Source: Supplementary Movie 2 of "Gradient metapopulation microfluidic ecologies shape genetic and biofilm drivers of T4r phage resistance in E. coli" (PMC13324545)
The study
The authors load motile E. coli into a microfabricated array of hexagonal microchambers joined by narrow channels, set up a gradient of the lytic bacteriophage T4r across it, and follow the bacterial population over days.

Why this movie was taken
It shows the ancestor strain (AD62, a K-12 derivative, constitutively expressing eGFP) across the whole array. About 10,000 cells were put in the inlet hole at the centre; the device was kept at 30 °C. LB flows in side channels joined to the outer chambers by 100 nm deep nanoslits; phage (2 × 10^9 virions/ml) is supplied from the bottom side only. Single panel: fluorescence snapshots (brightness reports eGFP bacteria) overlaid on a colour map of phage concentration, log10(c) in virions/ml, blue low to red high. The colours are calculated from a diffusion model, not measured, and ignore phage released by lysis. Images every 15 min; printed clock 0 to 75 h. Scale bar 1 mm.

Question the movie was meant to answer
Where and when do bacteria occupy the array, relative to the calculated phage concentration?

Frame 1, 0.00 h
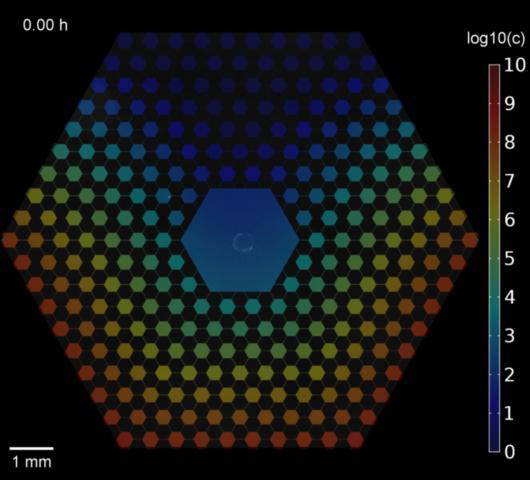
The system is a population of swimming E. coli meeting its lytic virus in a patchy habitat. AD62 cells express eGFP constitutively, so brightness reports where bacteria accumulate. They can grow on LB entering through the outer chambers and spread along the channels by swimming and, as known for E. coli, by chemotaxis up gradients created by their own nutrient consumption. The 100 nm slits should hold back cells while passing nutrients and, narrowly, phage. In other work, T4 attaches to LPS and OmpC on K-12 (PMC5221442) and bursts the cell, and r mutants lyse promptly because they lack lysis inhibition. Each infected cell can thus become a phage source, so dense growth may feed its own destruction unless resistant mutants arise. The experiment asks where bacteria can settle between plentiful phage and near absence of it.

At 0 h the array is essentially uncolonised: the only distinct signal is a faint ring at the central inlet, perhaps the hole's rim or cells there, and no chamber shows a clear population. The model already places about 10^8–10^9 virions/ml along the lower edge, 10^2–10^3 in the central chamber and below 10 at the top. At such low values a small chamber would probably hold no phage at all, making the upper array a potential refuge.

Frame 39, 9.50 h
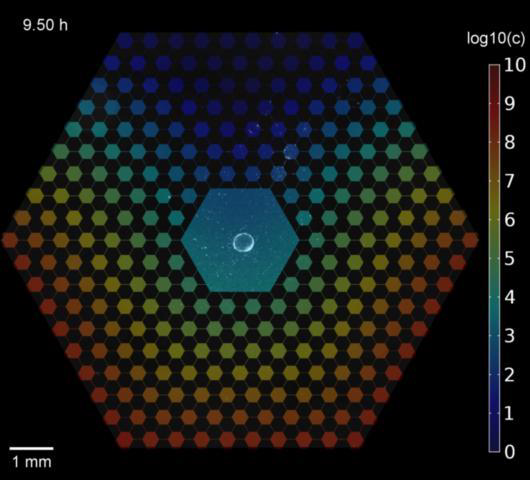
The bacteria have begun growing and dispersing, in several directions but most successfully into the low-phage side. eGFP signal at the inlet stays faint for about 3 h, then brightens, supporting cells growing around the rim; bright specks, probably small clusters, then multiply through the central chamber. From about 6–8 h signal appears in chambers above and to the right of the centre, and by 9.5 h sparse specks reach near the top edge. A few reach chambers beside the centre at a modelled 10^3.5–10^5 virions/ml. From about 8 h, very faint specks also enter the first rows below the centre, at about 10^4.5–10^6, while the lowest rows show no clear population.

With T4 adsorption rates from other work (about 10^-9 ml/min), growth should outpace infection by supplied phage until roughly 10^6–10^7 virions/ml. Early founding just below the centre fits that estimate, and phage killing could keep the lower edge empty. The upper left is nearly empty despite low phage, so chance founding by a few swimmers probably contributes too. No lysis is evident yet.

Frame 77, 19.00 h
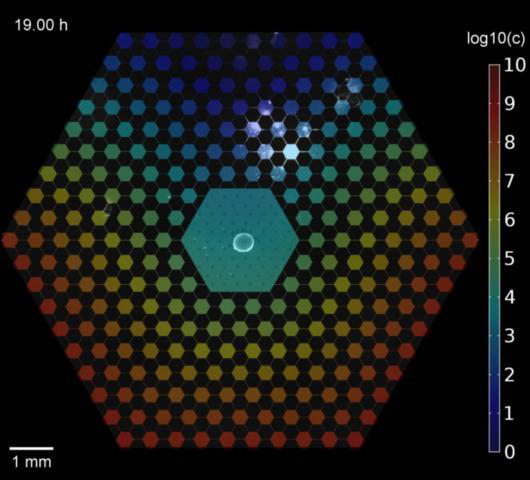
The population is splitting in two: bacteria in a few chambers above and right of the centre grow into dense patches, while the cells in and below the central chamber disappear, most likely by lysis. Their specks peak near 11 h, most are gone by about 15 h, and the chamber to the right clears too. Yet the eGFP signal does not leave with them: an even glow replaces the specks, outlines the chamber's pillars as dark dots, evens out across the chamber and then stays flat. Cells swimming away would take their eGFP along; burst cells release it, and the free protein can diffuse over a millimetre in hours. Non-growing free swimmers remain possible. Modelled phage is only about 10^3–10^4 virions/ml in the centre, too little to clear cells directly, so a few infections followed by bursts probably amplified it.

One patch chamber becomes uniformly bright by about 15 h, and its neighbours and connecting channels brighten too. The patch stays local, suggesting growth in place, probably by attached or aggregated cells, rather than a swimming front. Smaller groups emerge toward the upper right corner and, faintly, at the top edge. A weak group on the left, near 10^6 virions/ml, shows that occupation is not confined to the lowest modelled phage.

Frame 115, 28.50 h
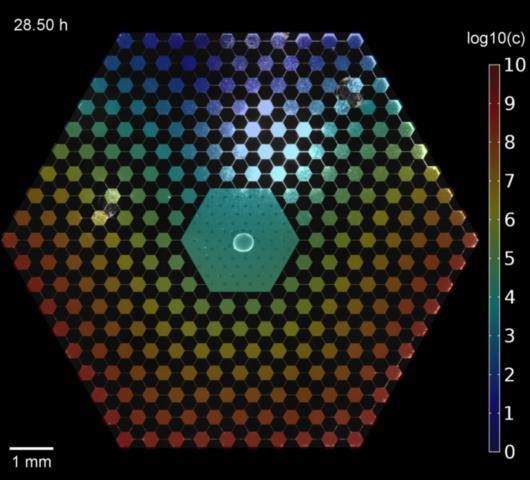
The bacteria are now expanding on two fronts. The patch above the central chamber fills chamber after chamber to uniform brightness, with sparser, speckled cells ahead of it reaching the top row and, by 28.5 h, re-entering the central chamber's upper margin. Growth plus dispersal through the channels fits this better than the purely local growth I proposed earlier.

From about 21–22 h, bacteria also accumulate at the outer walls of the upper-right edge chambers, beside the LB slits, probably through chemotaxis and faster growth on fresh medium. Within one to three hours bright rims also line the lower-right side and part of the bottom edge, at a modelled 10^8–10^9 virions/ml. There sensitive cells should be infected within minutes, so phage does not keep cells from arriving. A rare resistant clone would hardly light several millimetres of wall almost together; an influx of swimmers drawn to LB fits better, and in other work E. coli fronts crossed T4-rich ground without needing new resistance mutations (PMC13674483). By 28.5 h the bottom rims are already dimming, so these arrivals may not last. Two chambers on the left also brighten near 10^6, while the interior lower rows remain largely empty.

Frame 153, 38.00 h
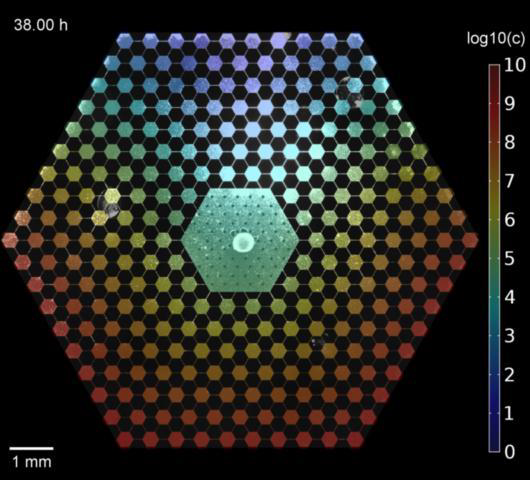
The bacteria now spread through most of the upper array, but their hold on the high-phage edge proves temporary. The dense patch persists and widens, and cells recolonise the central chamber from its upper margin downward: a haze of probably free cells thickens, bright clusters multiply from about 33 h, and the inlet hole fills by 38 h. Sparser cells then appear in chambers to the right of and just below the centre, at a modelled 10^5–10^6.5 virions/ml.

On the left, wall chambers above, at and below the corner brighten together from about 29–30 h, the lower ones near 10^8–10^9, again as if swimmers were gathering at fresh LB. Meanwhile the bright rims on the lower-right and bottom edges are mostly gone by about 31 h, and the right-edge chambers near 10^6–10^7 fade by 36–38 h. As the lower-right rims go, their chambers keep an even glow and a weak glow spreads inward, which suggests burst cells releasing eGFP more than a chemotactic band moving on. The cells on the left wall could be equally transient. The bottom rows remain largely empty.

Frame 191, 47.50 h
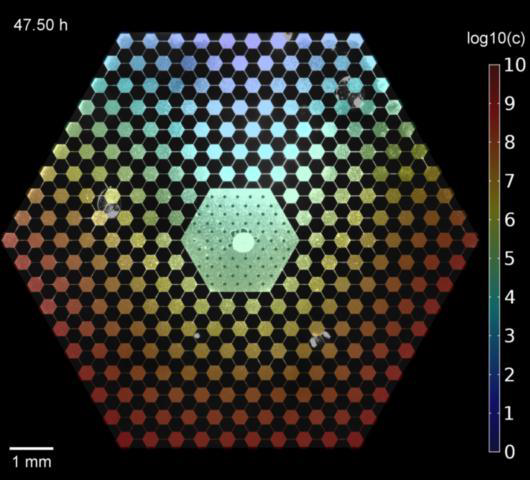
The bacteria have become a nearly continuous population across the upper and central array, and they are pushing toward higher phage. In the central chamber, the haze of cells thickens from the upper margin downward and hides most of the earlier clusters, although the upper part is still about 1.5 times brighter at 47.5 h. That took hours for about 2 mm, so growth on limited nutrients probably sets the pace rather than swimming. Chambers left of and below the centre also brighten, up to a modelled 10^6–10^7 virions/ml, near where infection should overtake growth. Starvation may help by limiting amplification: T4 can kill stationary-phase cells but makes few progeny until nutrients return (PMC5014867).

At 10^5–10^7 the two sides differ: upper-left wall chambers keep brightening while right-hand ones keep dimming, consistent with local lysis and phage amplification, or with emigration. Along the lower-left wall, near 10^8–10^9, bright specks thicken until about 40 h and vanish by about 44 h, leaving an even glow that stops brightening. As in the central chamber at 11–15 h, this suggests that the arriving cells burst and released eGFP, so the left wall has so far proved transient too. The bottom rows still show no clear population.

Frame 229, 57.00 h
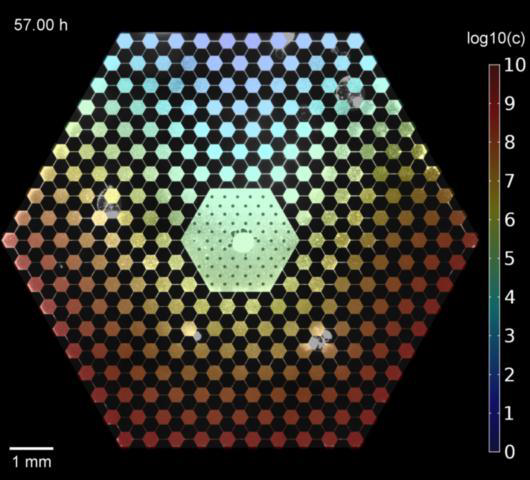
The bacteria are consolidating rather than collapsing. Chambers across the upper left fill from speckled to nearly uniform, and the haze in the central chamber becomes brighter and more even down to its lower margin, probably through continued growth of free cells. No lysis wave enters this dense population. Phage may be scarce there, adsorb to many poorly supportive cells, or face resistant ones.

Cells also regain ground at high phage, chiefly along the LB-fed walls. At the left corner and down the lower-left edge, at a modelled 10^8–10^9 virions/ml, the even glow stays flat until about 52 h; then bright rims form again against the outer wall and keep brightening, with faint ones at the bottom-left corner. Regrowth where an earlier wave of cells had apparently burst makes a resistant lineage plausible, and in other work T4 enriched a less susceptible subpopulation that rebuilt the population (PMC13674483). From about 52 h, right-edge chambers near 10^6–10^7 brighten again, from survivors or immigrants. Two foci below the centre, near 10^6.5–10^7, brighten beside growing signal outside the chamber outlines, perhaps cells sheltered in bonding gaps. The bottom interior still shows no clear population.

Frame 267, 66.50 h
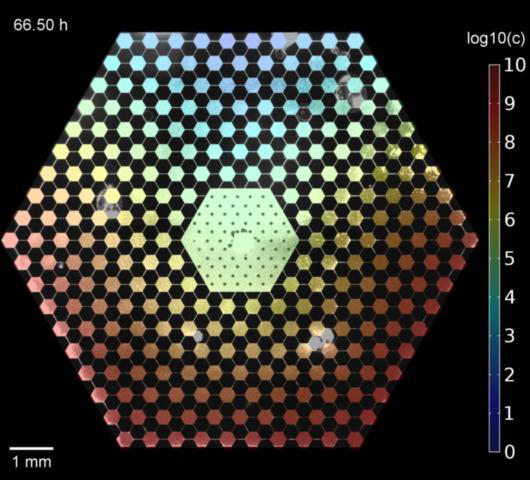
The bacteria now colonise the most phage-rich margin while thinning in some places they already held. From the left corner, cells fill chambers inward and down the lower-left edge, and by about 65 h a weaker signal lines the bottom edge, all at a modelled 10^8–10^9 virions/ml. Sustained growth there for hours strengthens the case for resistance, probably through altered LPS or OmpC, with fresh LB feeding the edge; real phage could also be lower than modelled if dense cells adsorb it. The right side has matching modelled phage but no comparable spread, which suits a chance-founded resistant lineage on the left.

On the right, edge chambers near 10^6–10^7 gain bright clumps. Chambers right of the centre lose their even haze but keep clusters, and by 66.5 h the central chamber's adjoining margin dims. Several upper chambers also dim at far lower modelled phage, so my picture of steady consolidation no longer holds everywhere. Lysis of free cells by locally amplified phage, with aggregates surviving, fits, but so does cells leaving for better-fed neighbours.

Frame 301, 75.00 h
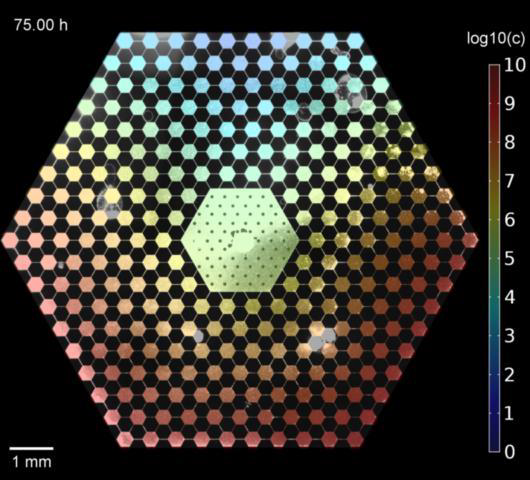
The bacteria are losing ground around the right of the central chamber while expanding where modelled phage is highest. The dim zone that entered the central chamber from its right corner advances across the lower right by roughly 1 mm in 8.5 h, and signal at its core falls to nearly half. That speed fits a plaque-like lysis front fed by phage released from neighbouring cells, so the absence of a lysis wave I noted at 57 h was temporary. Starvation, loss of GFP or emigration could also dim cells, but the contiguous advance from chambers already thinned favours lysis. Above and left of the centre, at only about 10^3–10^6, chambers also dim, but by only about a fifth and with little further change after 70 h. That is partial thinning rather than clearance, and starvation or local infection could cause it; phage released by lysis is not in the model.

On the left, cells at 10^7–10^9 brighten and spread inward chamber by chamber, and the bottom edge strengthens with signal now in the lower-left interior. Such growth makes resistance the likeliest explanation, untested here. The lower-right interior stays dim, while clumps persist near the right edge, perhaps as resistant or sheltered survivors.

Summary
Motile E. coli balance growth on LB entering at the walls, and dispersal through the channels, against infection by T4r, whose bursts can make local phage from cells. About 10,000 founders left little signal until roughly 3 h, then scattered through the centre, into the upper array and faintly just below the centre. By 19 h a few chambers above and right of the centre held dense patches, while cells in and below the centre had given way to an even glow, probably eGFP released by lysis. Between 22 and 38 h cells filled most of the upper array, re-entered the centre and lined the LB-fed walls even at high phage; the wall groups on the lower right faded by about 31 h and those on the lower left by about 44 h. By 57 h the upper and central population was nearly continuous, and cells were regrowing along the lower-left wall. From 57 to 75 h this left population spread along the phage-rich edge and inward. Meanwhile a dim front entered the central chamber from the right, probably through lysis. The pattern suggests early refuge, repeated arrival and lysis at high phage, then probable resistance. Neither phage nor resistance was measured.

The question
The movie answers this partly. Occupation in space and time is clear. Dense growth starts at low calculated phage (19 h), fills the upper array and re-enters the centre at about 10^4–10^5 virions/ml (38 h), and by 57 h reaches 10^6–10^7 below the centre. Walls at 10^8–10^9 are occupied only briefly at first (lower right about 22–31 h, lower left about 29–44 h), then lastingly on the left from about 54 h and along the left and bottom edges by 75 h. The lower-right interior stays largely empty. Calculated phage therefore predicts early dense growth fairly well but fails later, since matching left and right positions differ and low-phage areas dim. Real phage may differ, and one device without a phage-free control cannot establish cause.

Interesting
1. The lower-left wall at 10^8–10^9 is occupied, apparently cleared (40–44 h) and then regrown and extended (54–75 h), while the mirrored right side mostly is not. A chance-founded resistant lineage is likely (moderate confidence), though uneven LB or phage supply is possible. Sample both sides, test T4 adsorption and plating, sequence LPS and ompC genes, and repeat devices.

2. Specks of cells turn into an even glow without loss of total signal in and below the centre (11–15 h). Lysis releasing eGFP explains this best (moderate confidence), which would mean phage amplification where the model gives only 10^3–10^4; non-growing free swimmers are the alternative. Image at single-cell resolution, use a membrane-permeability dye, and titrate local phage.

3. A dim front crosses the central chamber's right side late (63–75 h), roughly 1 mm in the last 8.5 h, while bright clumps persist to its right. It could be a plaque-like lysis wave that spares aggregated or resistant cells (moderate confidence for lysis, low for the clumps), but starvation, GFP loss or emigration remain possible. Use labelled phage and a phage-free device, and re-expose dispersed clump cells to T4r.

